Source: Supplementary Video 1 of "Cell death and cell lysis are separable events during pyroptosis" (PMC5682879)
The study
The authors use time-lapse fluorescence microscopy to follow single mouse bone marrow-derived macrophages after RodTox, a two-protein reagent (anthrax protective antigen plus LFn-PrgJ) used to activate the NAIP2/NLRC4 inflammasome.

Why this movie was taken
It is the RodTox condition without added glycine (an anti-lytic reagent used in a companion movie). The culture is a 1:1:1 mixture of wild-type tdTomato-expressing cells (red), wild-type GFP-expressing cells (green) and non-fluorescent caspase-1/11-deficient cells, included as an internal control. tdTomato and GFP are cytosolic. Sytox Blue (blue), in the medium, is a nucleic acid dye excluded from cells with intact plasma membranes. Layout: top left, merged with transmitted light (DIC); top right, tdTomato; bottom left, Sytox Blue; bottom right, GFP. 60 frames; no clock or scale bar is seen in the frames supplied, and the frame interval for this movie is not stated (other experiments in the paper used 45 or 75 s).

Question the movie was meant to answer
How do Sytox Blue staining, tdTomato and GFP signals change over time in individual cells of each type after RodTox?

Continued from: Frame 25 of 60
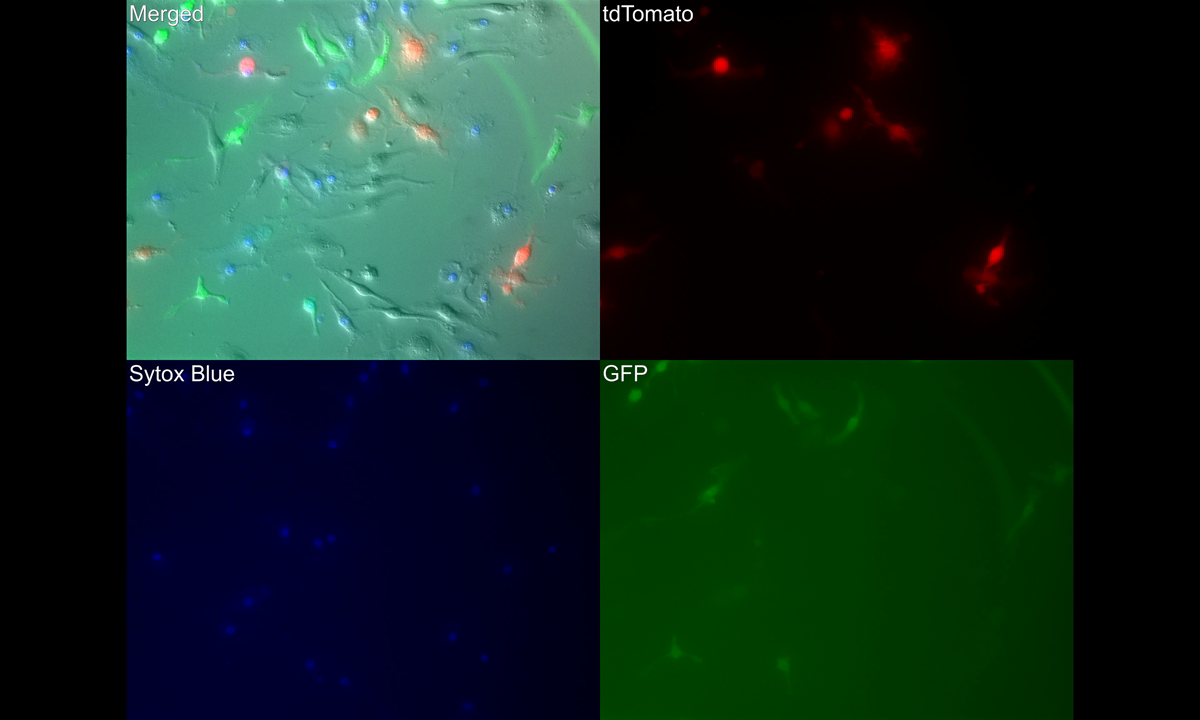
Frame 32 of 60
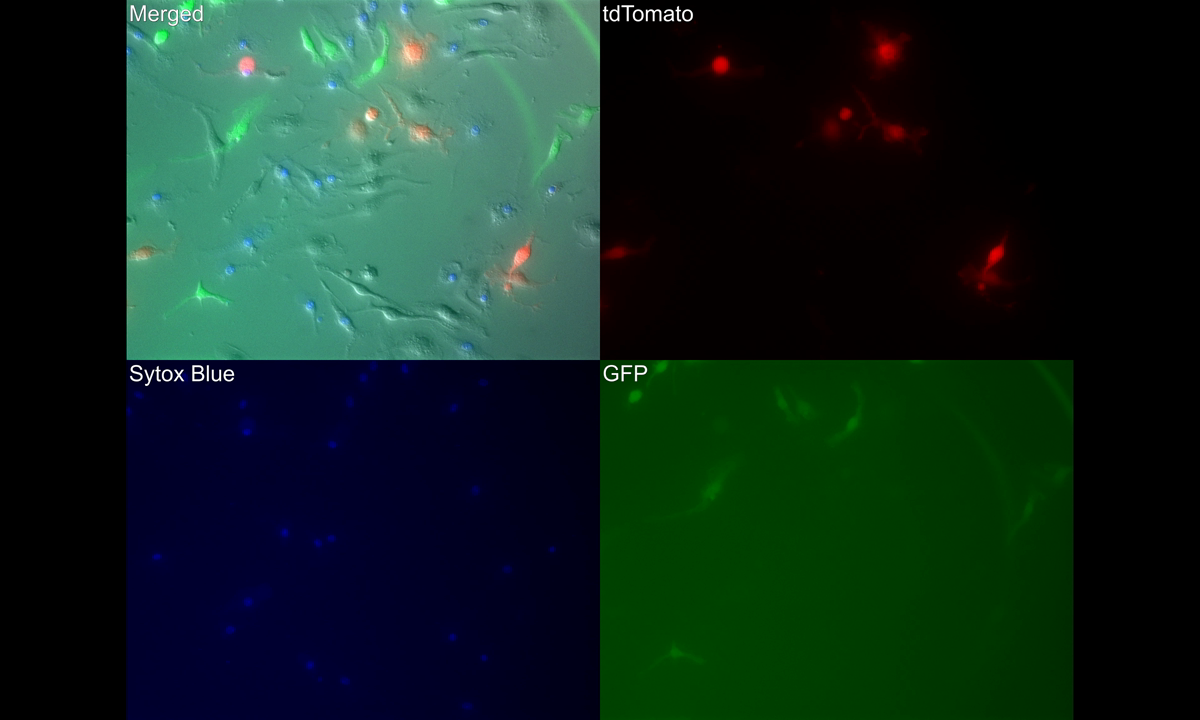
The compact GFP macrophage near the lower edge completes lysis abruptly. Its Sytox was detectable at frame 23 and distinct by frames 24-25, and by frame 26 nearly all GFP has gone while the nucleus stays stained. A loss this steep, after only a modest leak, probably reflects membrane rupture following gasdermin D pore formation, though a sudden rise in pore number could contribute. A pale, nearly empty bubble bulges beside its nucleus, and the body and process then stay still. The central tdTomato spindle instead ends its slow drain, losing its last dim body signal by about frame 27.

After that, death pauses: no clearly new nucleus admits Sytox. The upper tdTomato cell, ballooned beside its stained nucleus, still holds most of its protein; the sphere enlarges while it dims slowly, so its leak is unusually limited.

The lumpy GFP cell at upper left re-elongates without Sytox, so its earlier retraction now looks more like motility than a step toward lysis. Other intact wild-type cells and clearly separate, originally unlabelled cells also reshape while excluding dye.

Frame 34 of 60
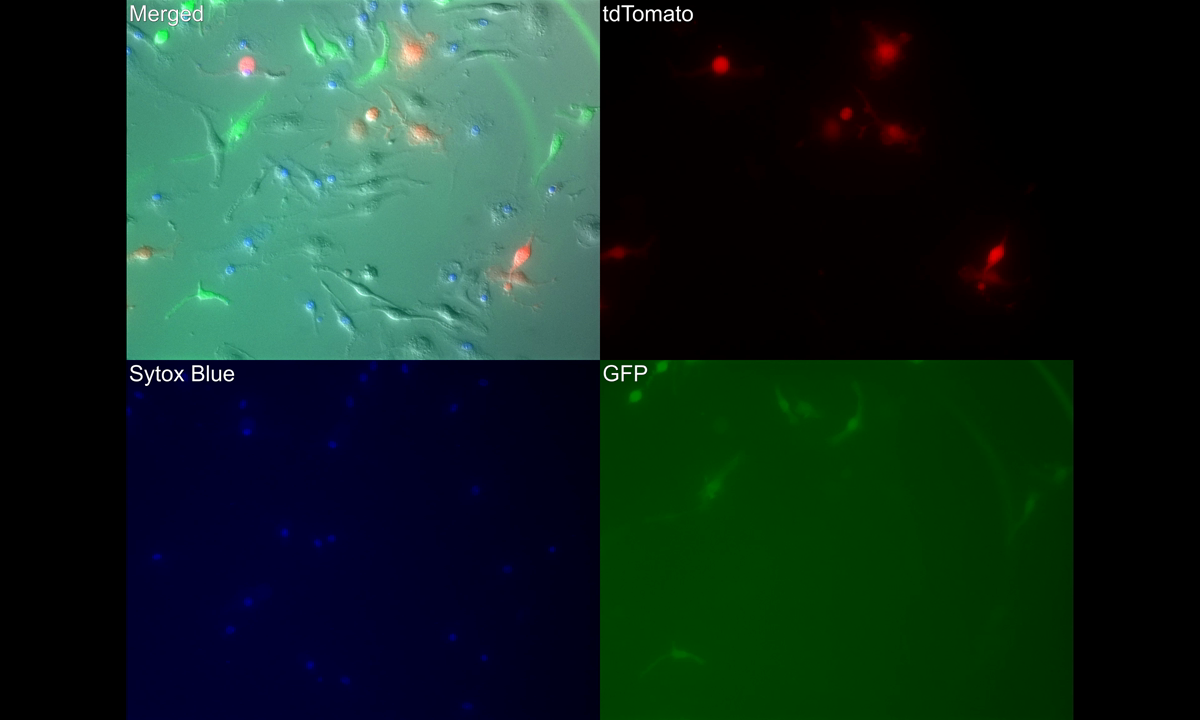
The pause in lysis continues: no new nucleus clearly admits Sytox, although the spindle of the lower-right tdTomato pair shows the barest hint at the end, and no remaining labelled macrophage abruptly loses its protein. The cells still excluding dye instead keep remodelling. The GFP cell at lower left draws out of its three-pointed shape and sends a longer, curved process away from the body. The upper tdTomato cell pushes out a small rounded lobe at its margin, which could be a ruffle or an early bleb; without Sytox it cannot be called a step toward lysis. In the central tdTomato group, a cell rearranges its thin processes but keeps its body signal. Such changes probably reflect ongoing actin-driven motility, so these survivors may have received less LFn-PrgJ or not reached the caspase-1 activity needed for lysis.

The ballooned tdTomato body beside its stained nucleus is leaking slowly: it has lost about a fifth of its peak signal, while the brightest tdTomato cell barely changes. Clearly separate unlabelled cells stay Sytox-negative, as does the large unlabelled cell at the right margin, which has been there from the start and reshapes its edge.

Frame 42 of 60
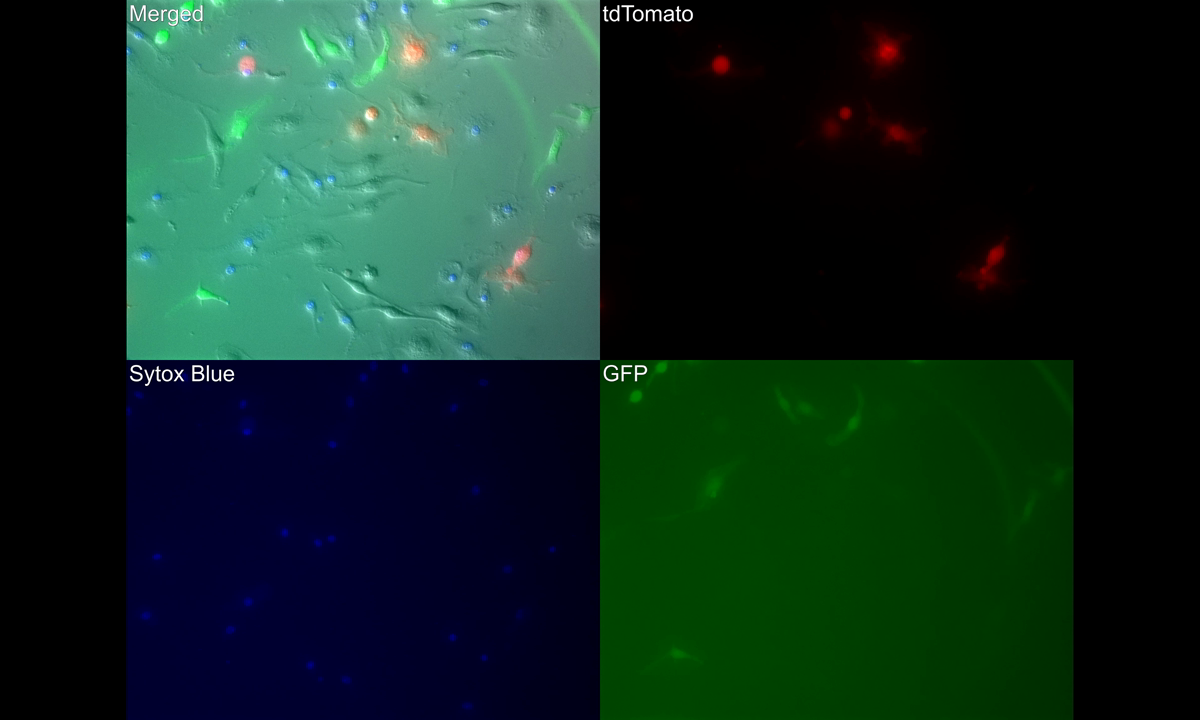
The lull in lysis ends: a tdTomato macrophage near the left edge, which still excluded Sytox at frame 34, goes through both steps of membrane failure. Its nucleus stains from about frames 35-36 while the cell is still full, and nearly all the protein is gone by frames 38-39. At least some apparent survivors were therefore only late, probably because caspase-1 activity or gasdermin D pores took longer to reach a damaging level.

The spindle in the lower-right tdTomato pair takes up dye far more slowly: a bare hint at frame 34 builds steadily into a distinct nuclear signal by frame 42. Its tdTomato holds level until about frame 40 and has then fallen by nearly a third, without loss of shape, so bulk leakage is only beginning after several frames of permeability. So gradual a rise in dye suggests few or slowly accumulating pores.

Other labelled cells remodel without dye entry. The GFP cell at lower left withdraws the long process it had extended, and the upper tdTomato cell loses its rounded lobe and becomes more star-shaped, favouring a transient ruffle over an early lytic bleb. Clearly separate, originally unlabelled cells still exclude Sytox.

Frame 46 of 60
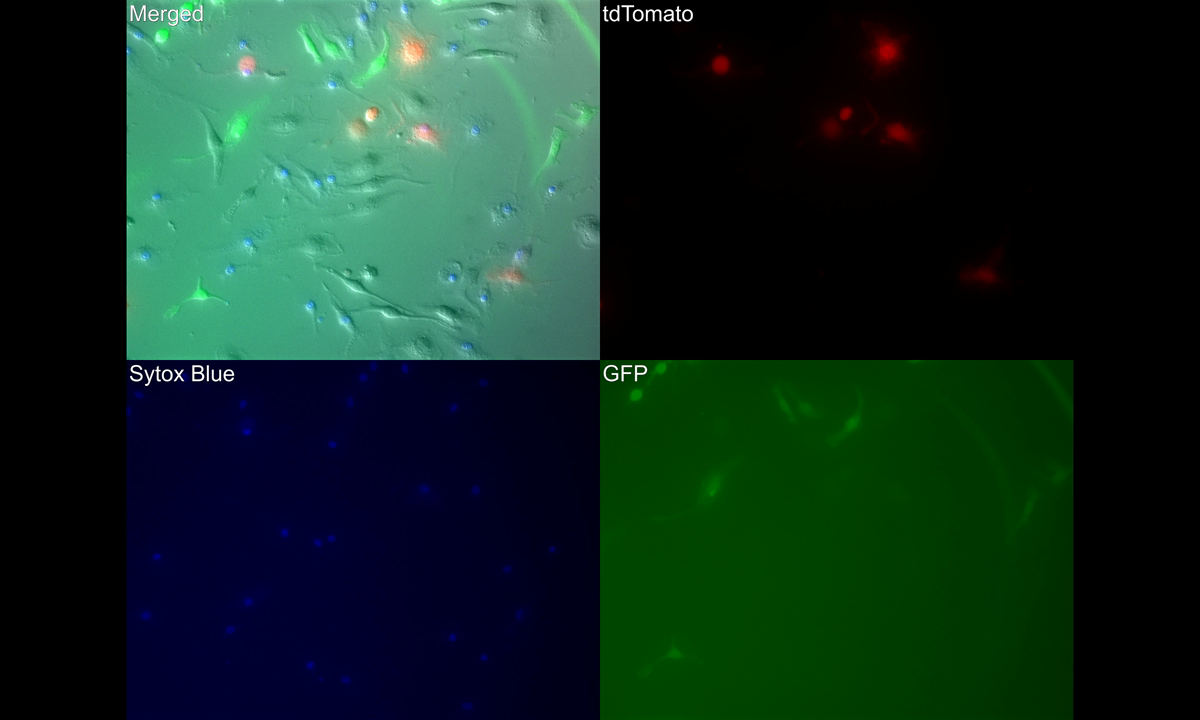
The late wave of pyroptosis continues, with two tdTomato macrophages at successive stages of membrane failure. The spindle in the lower-right pair, already Sytox-positive and starting to leak, now drains stepwise over about three or four frames to a trace while its nuclear staining strengthens. Dye entry therefore preceded its bulk loss by nearly ten frames. The slow decline suggests leakage through a restricted opening, either gasdermin D pores or a small tear. Its partner keeps tdTomato and shows no clear nuclear Sytox, so lysis did not spread immediately by contact.

The star-shaped central tdTomato cell draws in over frames 43-44, leaving thin tdTomato-containing strands behind, and its nucleus admits Sytox at about frames 44-45. It remains well filled at frame 46, so it is permeable but has not lost its protein in bulk. Retraction probably accompanied early injury here, although the lumpy GFP cell showed that retraction alone is not diagnostic.

The lower-left GFP cell extends a new process, and clearly separate, originally unlabelled cells still exclude Sytox, one spreading its edge near the centre.

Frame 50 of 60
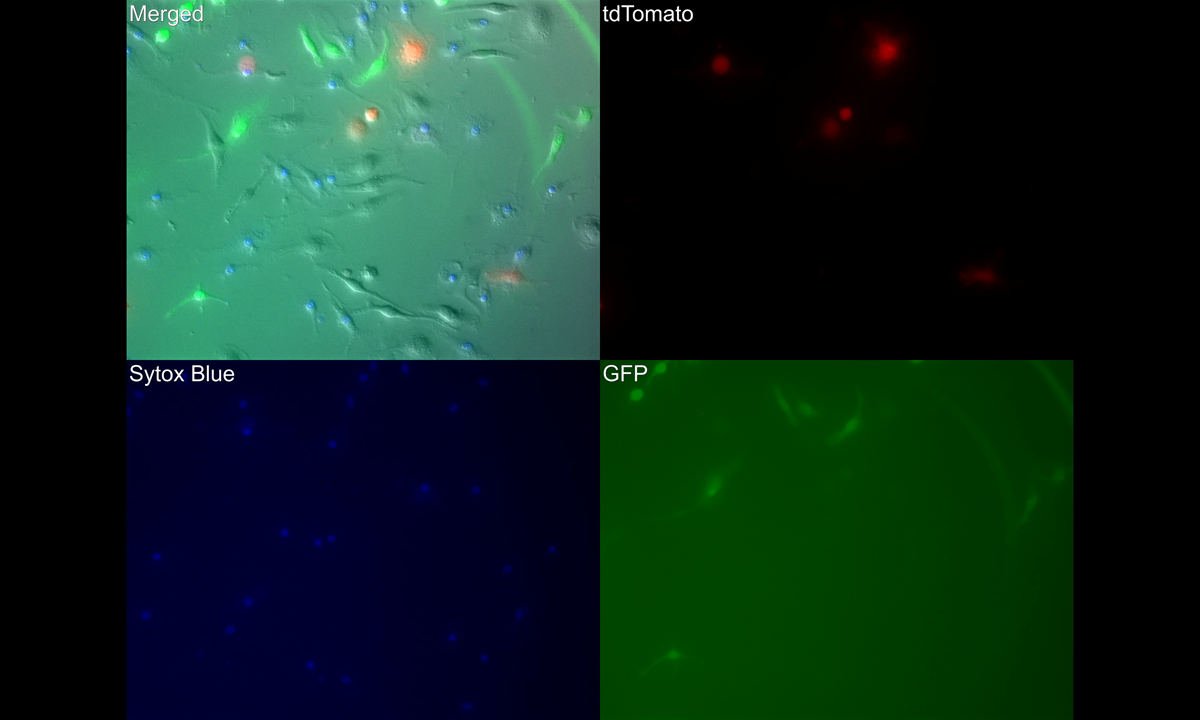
The star-shaped central tdTomato macrophage completes lysis, again in order: its nucleus admitted Sytox by about frames 44-45, its cytosol stays well filled through frame 47, and tdTomato then falls stepwise over frames 48-50 to a trace while nuclear Sytox strengthens. Its edge, which had kept ruffling and sending out processes until just before dye entry, no longer moves, so active motility ended near permeabilization and before the protein escaped. The thin strands it left behind lose tdTomato too, so they were probably still connected to the leaking cytosol or permeable themselves. A granular, probably swollen body remains attached around the nucleus. The multi-frame drain fits escape through pores or a small tear better than instantaneous rupture.

The motile GFP cell at lower left now probably begins to permeabilize: a very faint Sytox spot appears over its body by frame 50, with GFP retained and the body more rounded. Later frames must confirm this, but its earlier process extension evidently would not have guaranteed survival.

A small central tdTomato cell rounds up without Sytox, and the lower-right survivor shortens a process, also without Sytox. Clearly separate, originally unlabelled cells remain Sytox-negative.

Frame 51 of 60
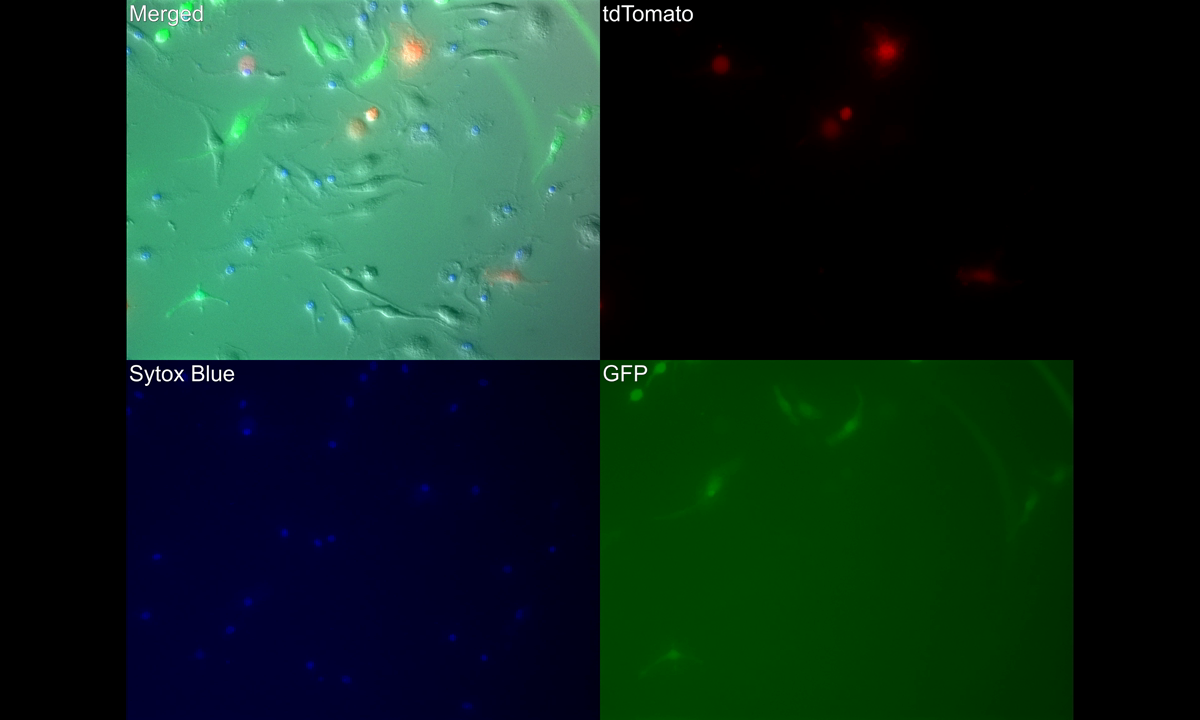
The motile GFP macrophage at lower left has now become permeable: the very faint Sytox spot noted over its body at frame 50 is more distinct, while the body and processes still hold GFP. Any dimming is slight, so dye entry again comes before bulk protein loss. Its gasdermin D pores are probably still few, or too recent to have drained it.

A second GFP cell, the elongated one near the right edge, may be starting the same step. A barely detectable Sytox spot appears over its body, which still contains GFP. This needs confirming in later frames, but it would extend the late wave to another apparent survivor.

The central tdTomato cell loses its last trace of protein, leaving its Sytox-positive nucleus in an attached, granular remnant. The lower-right tdTomato survivor still excludes dye, as do the clearly separate, originally unlabelled spindles nearby, so the caspase-deficient control still holds.

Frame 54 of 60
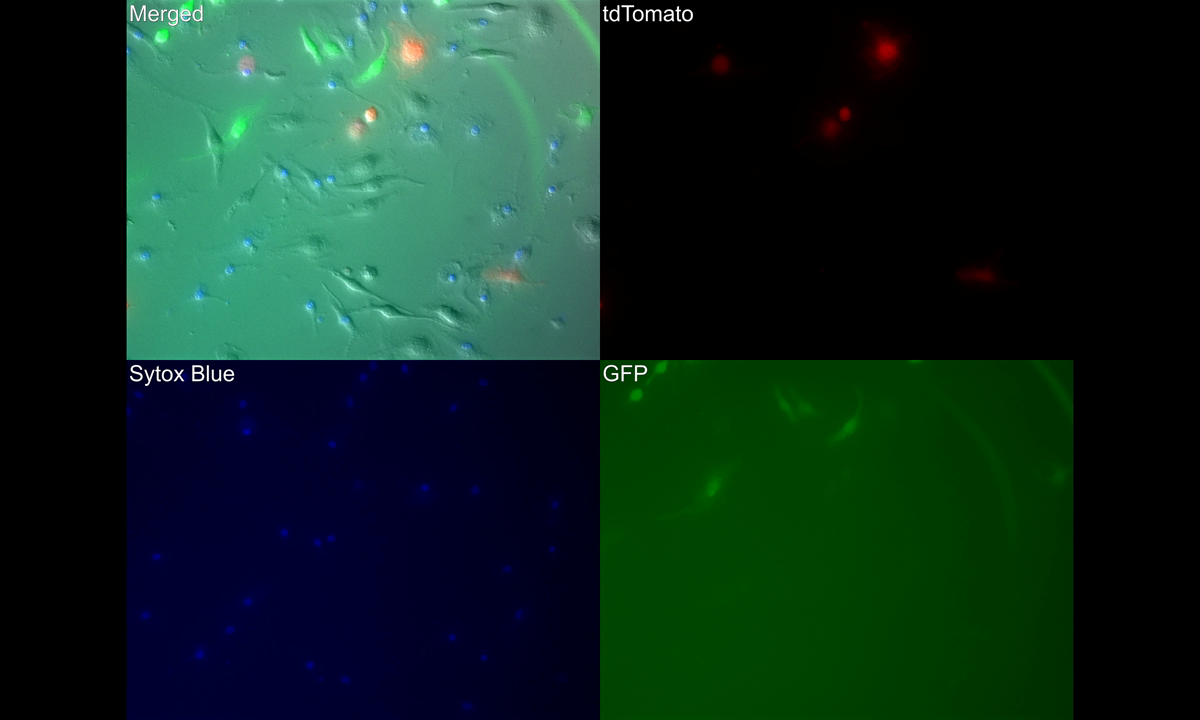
Both late-permeabilizing GFP macrophages now complete lysis, so survival until this stage was delay rather than resistance. The motile cell at lower left loses most of its GFP between frames 51 and 52 and the rest by frame 53, while its nuclear Sytox strengthens. The elongated cell near the right edge, whose dye entry was tentative, is confirmed: it dims but still holds GFP at frame 52, has lost most of it by frame 53 and is empty by frame 54, with a distinct Sytox-positive nucleus. Such steep losses two or three frames after dye entry probably reflect membrane rupture following gasdermin D pore formation, although rapid pore accumulation remains possible. The emptied bodies stay attached and stop moving.

The larger rounded tdTomato cell of the central pair now shows a very faint Sytox spot with most of its protein retained, probably the next cell to permeabilize; later frames must confirm it. The GFP neighbour at the right edge and the lower-right tdTomato cell keep their protein without clear dye entry. Clearly separate, originally unlabelled cells still exclude Sytox.

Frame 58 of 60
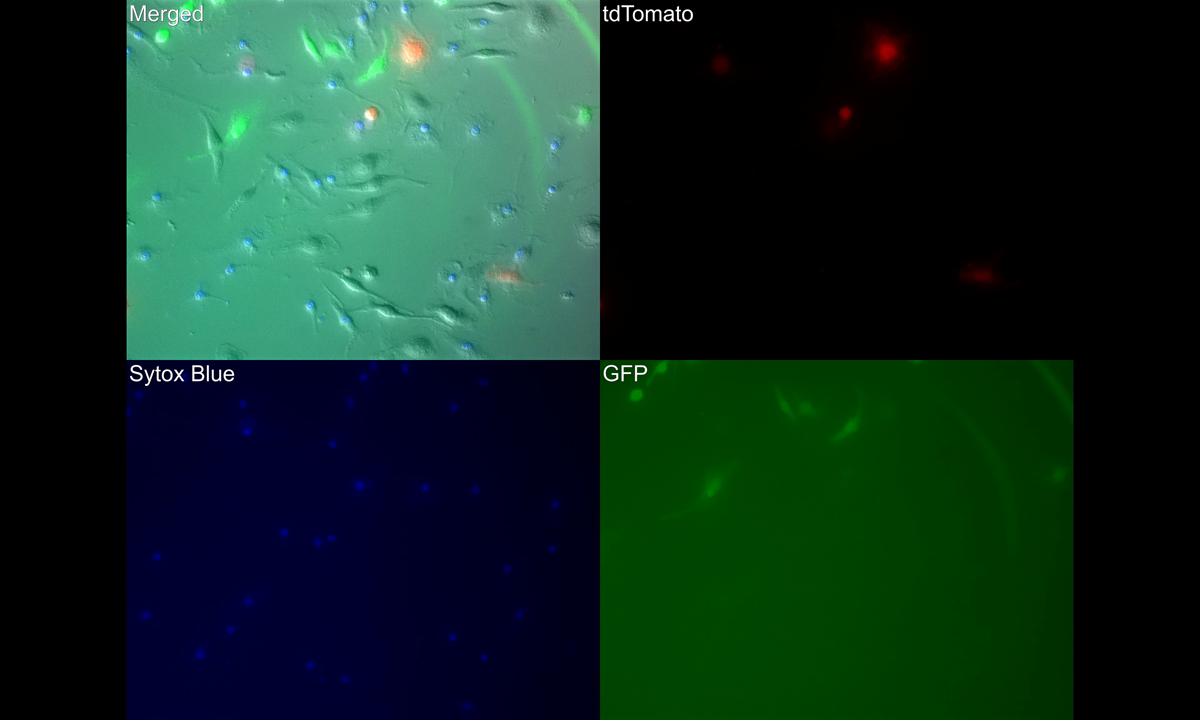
The larger rounded tdTomato macrophage of the central pair now goes through both steps of membrane failure. The tentative Sytox signal at frame 54 is confirmed: its nucleus stains progressively through frame 56 while the body still holds tdTomato, which then falls to about a third by frame 58 as the nuclear signal becomes strong. This drain over a few frames fits escape through accumulating gasdermin D pores or a small tear. Its smaller, rounder partner, almost touching it, stays full and Sytox-negative, so rounding does not by itself mean lysis, and failure has not spread at once by contact.

The ballooned tdTomato body beside its stained nucleus at upper left loses about another third and is now below a fifth of its peak, while the brightest tdTomato cell hardly changes. It has therefore leaked slowly for tens of frames, with its rounded outline still intact.

The lower-right tdTomato cell and the right-edge GFP cell keep their protein without clear dye entry. Clearly separate, originally unlabelled cells remain spread and Sytox-negative, as expected if lysis requires caspase-1/11. A small ragged body that drifts in near the lower right carries faint Sytox; arriving loose, it is probably a detached corpse or debris and does not count against that control.

